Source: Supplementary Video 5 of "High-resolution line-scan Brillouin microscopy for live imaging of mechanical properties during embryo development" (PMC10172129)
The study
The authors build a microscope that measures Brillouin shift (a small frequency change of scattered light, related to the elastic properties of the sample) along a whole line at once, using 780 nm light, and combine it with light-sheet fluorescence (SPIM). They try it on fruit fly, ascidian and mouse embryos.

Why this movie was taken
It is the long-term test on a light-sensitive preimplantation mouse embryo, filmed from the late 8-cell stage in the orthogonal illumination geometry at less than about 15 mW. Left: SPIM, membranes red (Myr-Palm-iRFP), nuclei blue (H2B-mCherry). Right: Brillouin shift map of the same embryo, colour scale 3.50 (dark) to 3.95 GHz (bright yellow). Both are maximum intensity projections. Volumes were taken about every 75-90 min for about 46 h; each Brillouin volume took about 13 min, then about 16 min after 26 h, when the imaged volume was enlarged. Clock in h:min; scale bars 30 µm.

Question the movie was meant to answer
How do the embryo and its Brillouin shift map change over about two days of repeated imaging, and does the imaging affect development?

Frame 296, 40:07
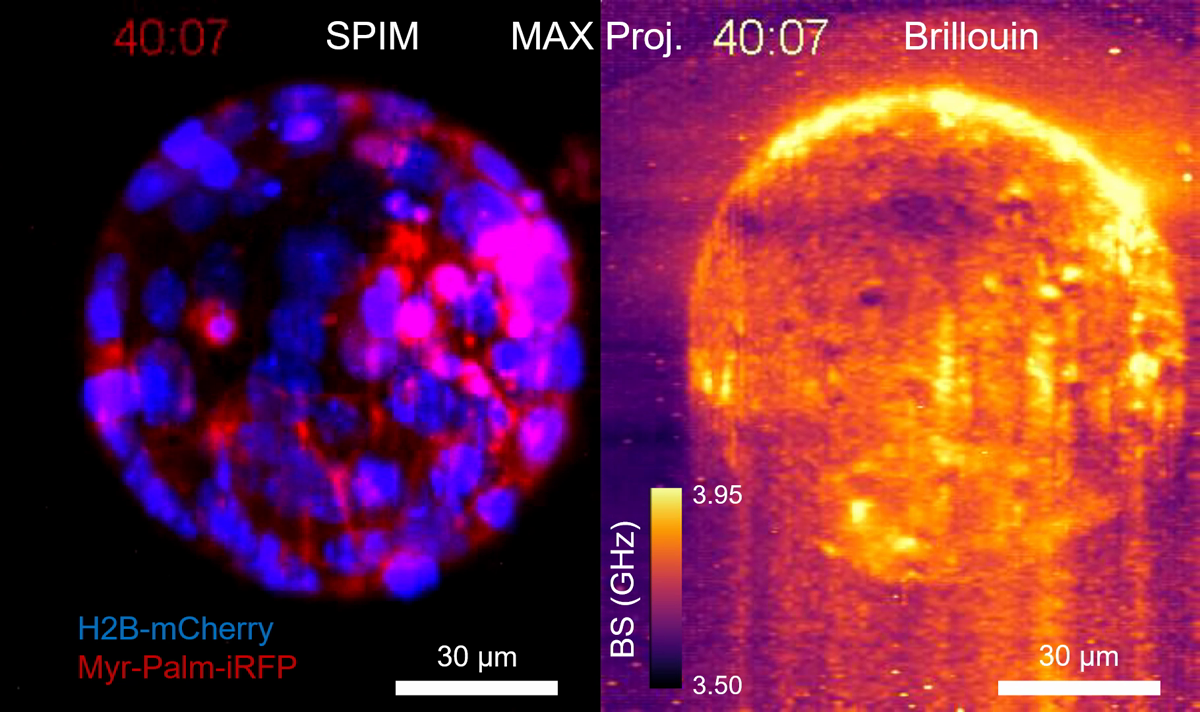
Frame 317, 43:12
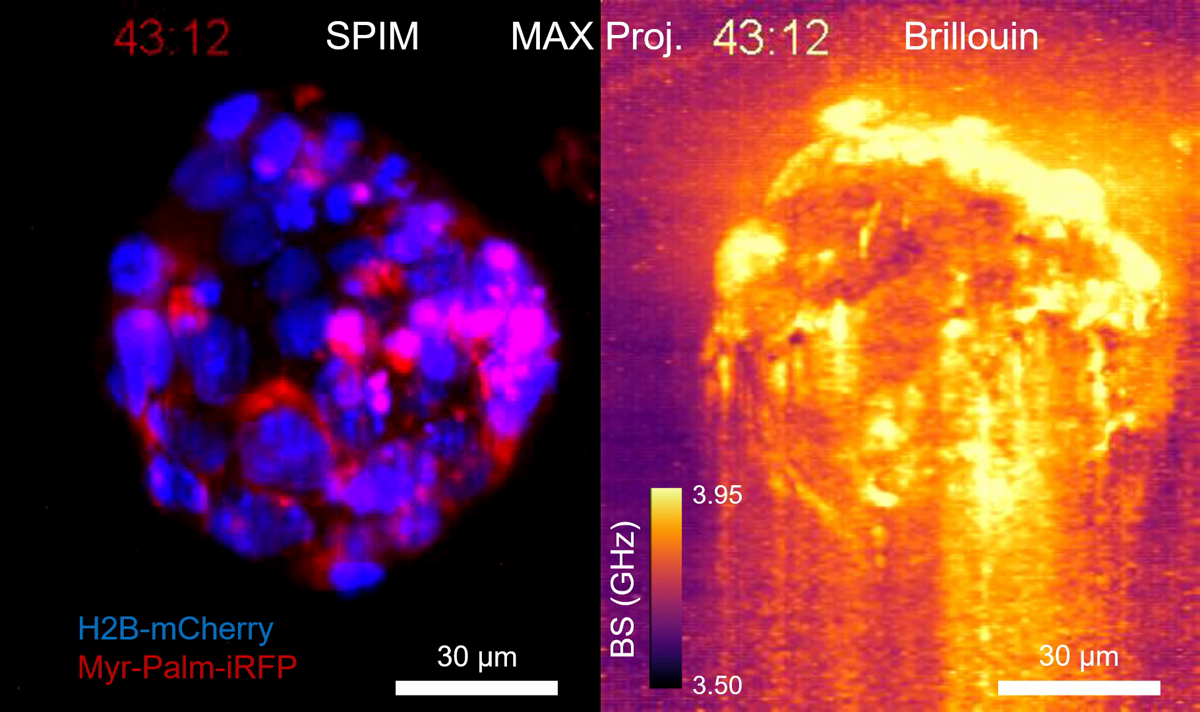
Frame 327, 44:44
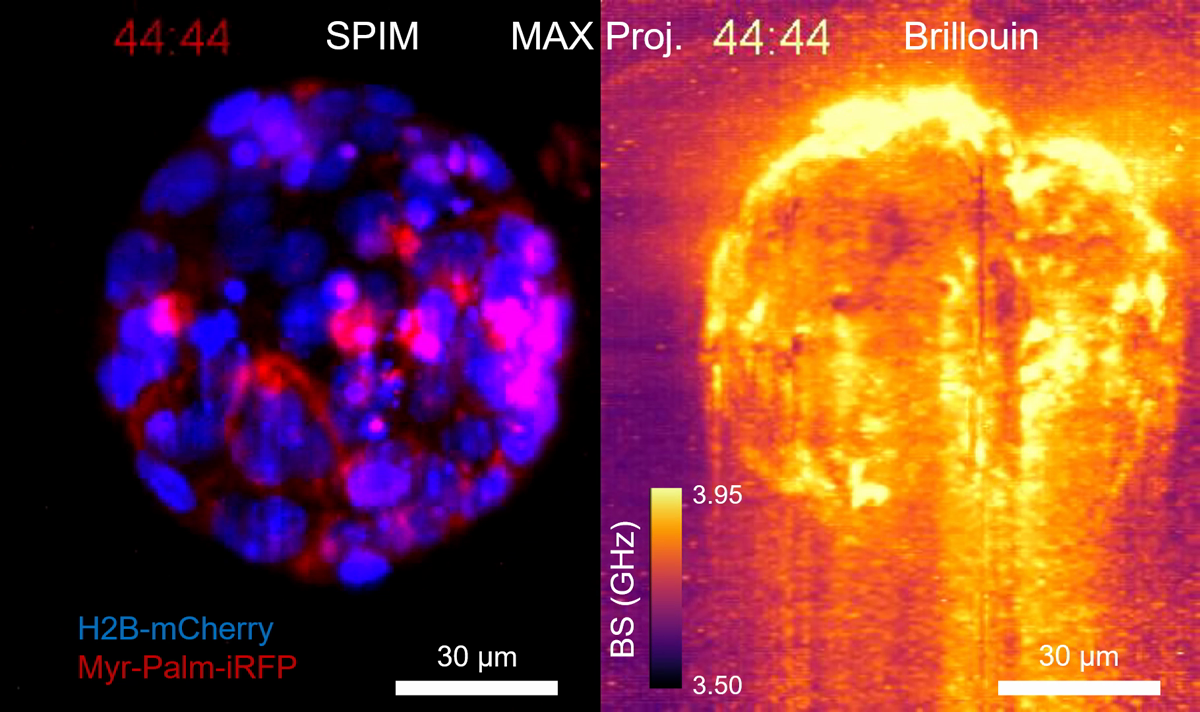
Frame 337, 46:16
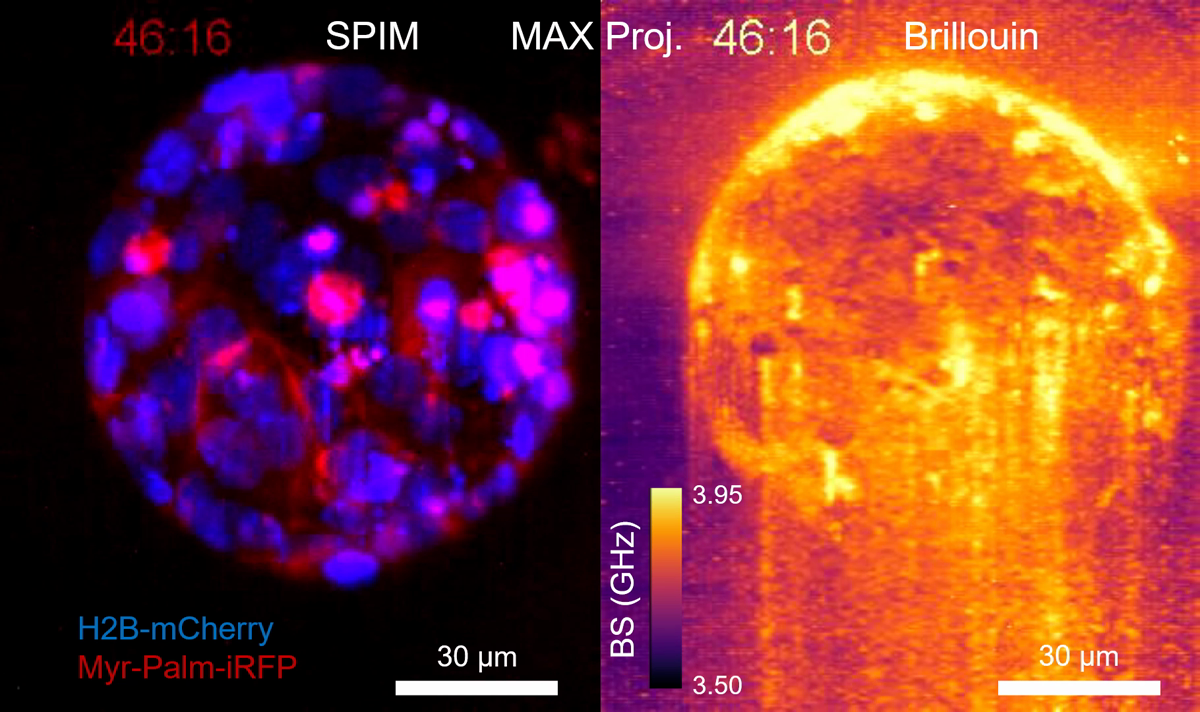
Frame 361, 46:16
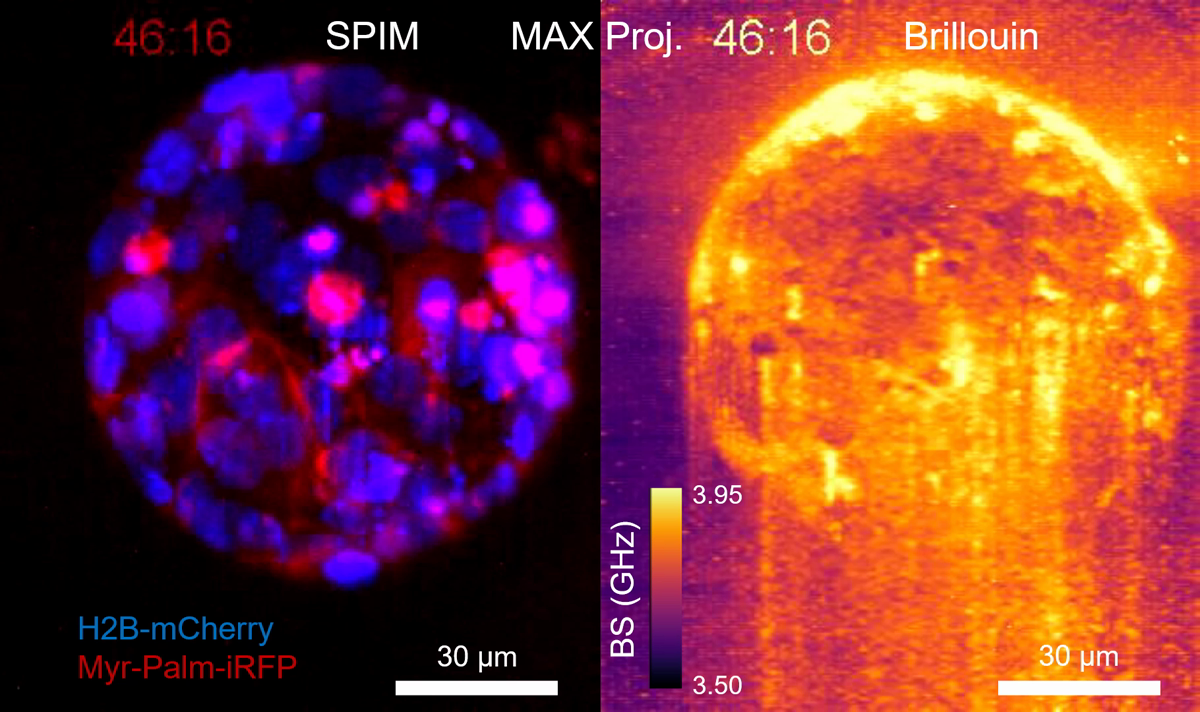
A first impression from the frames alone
The visible cell number looks low for 46 h of development, although size and cavitation proceed. Seen: about 14 nuclei at 00:00, about 25 at 12:52, more than about 40 at 40:07 and nearly 50 at 46:16, with dense bodies accumulating. Established: mouse embryos roughly two days after the late 8-cell stage commonly have on the order of a hundred cells. Projection overlap makes the counts lower limits, so the gap may be partly or wholly apparent. Inference: cell cycles may lengthen, or death may offset division, after the 32-cell stage. Cavity size would then hide a proliferation cost that 'develops to blastocyst' does not test.

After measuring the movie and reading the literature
Projected nuclei cannot settle the cell number
A flattened view of one mouse embryo hides many nuclei, so its low visible count cannot show slow growth; rough estimates from slices run from about 50 to 120 cells, which neither shows nor excludes a shortfall, and no unimaged embryo was counted.

Needed first, and not possible here: a 3D nuclear count and counts of unimaged siblings. Everything below concerns one embryo.

The embryo begins with about 15 nuclei by eye and the reader saw nearly 50 at 46 h, where about a hundred might be expected. A single detector finds 27 at 12:52 and 61 at the end, with some fragments. So the visible count is roughly right.

It is not the cell number. When the cavity collapses, nuclei stack behind one another and the count falls at once: 44-31-42, 47-35-44 and 59-45-57 around three collapses. A fourth small volume, 38:35, shows no drop. Model blastocysts say the same, their count flattening near 47 beyond 70 nuclei. That model is imperfect: four of the last five real counts lie above its ceiling.

A thin slice does not stack nuclei. Video 6 has 14-20 profiles in the last five volumes, which the model reads as about 60-120 nuclei. Three sections in Extended Data Fig. 8b average about 11 by eye, nearer 50-60. The slice gauge also reads low at 00:00 and high at 12:52. More telling, slice profiles do not rise after 29:22: mean 18.1 over seven volumes, then 16.6 over the last five. This fits slowed growth, loss, or simply a different cut through the inner cell mass. I therefore cannot call the gap mostly apparent with confidence: about 50%, with a real shortfall from any cause at 60%.

Published cultured controls include some below 100 cells, and the inner cell mass shrinks with long culture, so a real shortfall would be ordinary. Red light can lower total cell number without lowering blastocyst rate, so the reader's general idea is in print. Whether 780 nm light did so here is untested (15%).

The inner cell mass side does look thinner late in the slice: red wall 17.4 to 7.6 um from 29:22 to 46:16. Nuclear thickness changes less and irregularly (10.0, 8.7, 9.0, 5.1, 7.9 um), and red was near display saturation early. This is a lead only.

The paper says that cell number resembled controls, but shows 26 inner cells in a fixed embryo and one projection of each kind. Reviewer 3 asked for numbers; the authors cited Fig. 8c,d and cavity oscillations. The missing count was thus already noted.

Verdict: visible count partly confirmed; cause undecided; little new.

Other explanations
1) Ordinary culture delay. For: cultured embryos show smaller ICMs after long culture and culture-induced delay, with some controls <100 cells. The embryo was in G-1 Plus under oil; that this is a cleavage-stage medium is background knowledge. Against: no sibling count. About 45% as a contributor.
2) Slower division or death caused by imaging. For: daily 620 nm light lowered total cell number while blastocyst rate held; plane profiles stop rising and dense bodies appear. Against: different wavelength and dose; the one control shown looks qualitatively similar and one fixed embryo has 26 ICM cells. Timing alone does not give cause. About 15%.
3) Late loss, spreading or rolling of the ICM. For: red wall and both projection areas shrink. Against: nuclear thickness changes little and irregularly; one plane; display saturation. A persistent upper-left bright pair argues against large rolling. About 35% that ICM cell loss contributes.
4) Reader under-count. Partly true at the end (about 50 against 61 detected), but fragments inflate the detector.

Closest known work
Nearest: PMC9428105 (opened): daily 620 nm light gave blastocysts with fewer total cells, ICM number unchanged; only 590 nm lowered blastocyst rate. Same idea that reaching blastocyst can hide a cell-number cost; differs in wavelength, dosing and in having controls.
PMC10172129 (opened; source): claims normal cell number; reviewer asked for it to be quantified.
PMC5120222 (opened): >150 cells at E4.5, most cultures taken to 120-170 cells, some cultured controls <100, ICM size lower after long culture. No line-scan imaging.
PMC7513828 (opened): ICM growth curves with deaths and divisions in intact control embryos.
PMC10978378 (abstract only): nuclei counted in 3D by optical coherence microscopy as a quality marker.
Left as new: only an unreplicated hint, in 1 embryo, that the ICM side thins after about 38 h.

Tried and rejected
(a) 'A projection cannot show more than about 50 nuclei' - withdrawn: the real detector count reaches 61, above the model. (b) Plane and figure sections as agreeing - withdrawn: the sections read lower. (c) Coverage turned into N by a random-overlap formula: about 15 at start, near 50 at end; never tested against known N. (d) Small-blob counter for dead bodies: jumps at the display change. (e) Radius from the plane failed after 27:50; replaced by a hull of projected nuclei. (f) First wall thickness mixed colours; repeated per channel. (g) Plain bleaching as the cause of red thinning: left-half red does not fall, local loss not excluded.

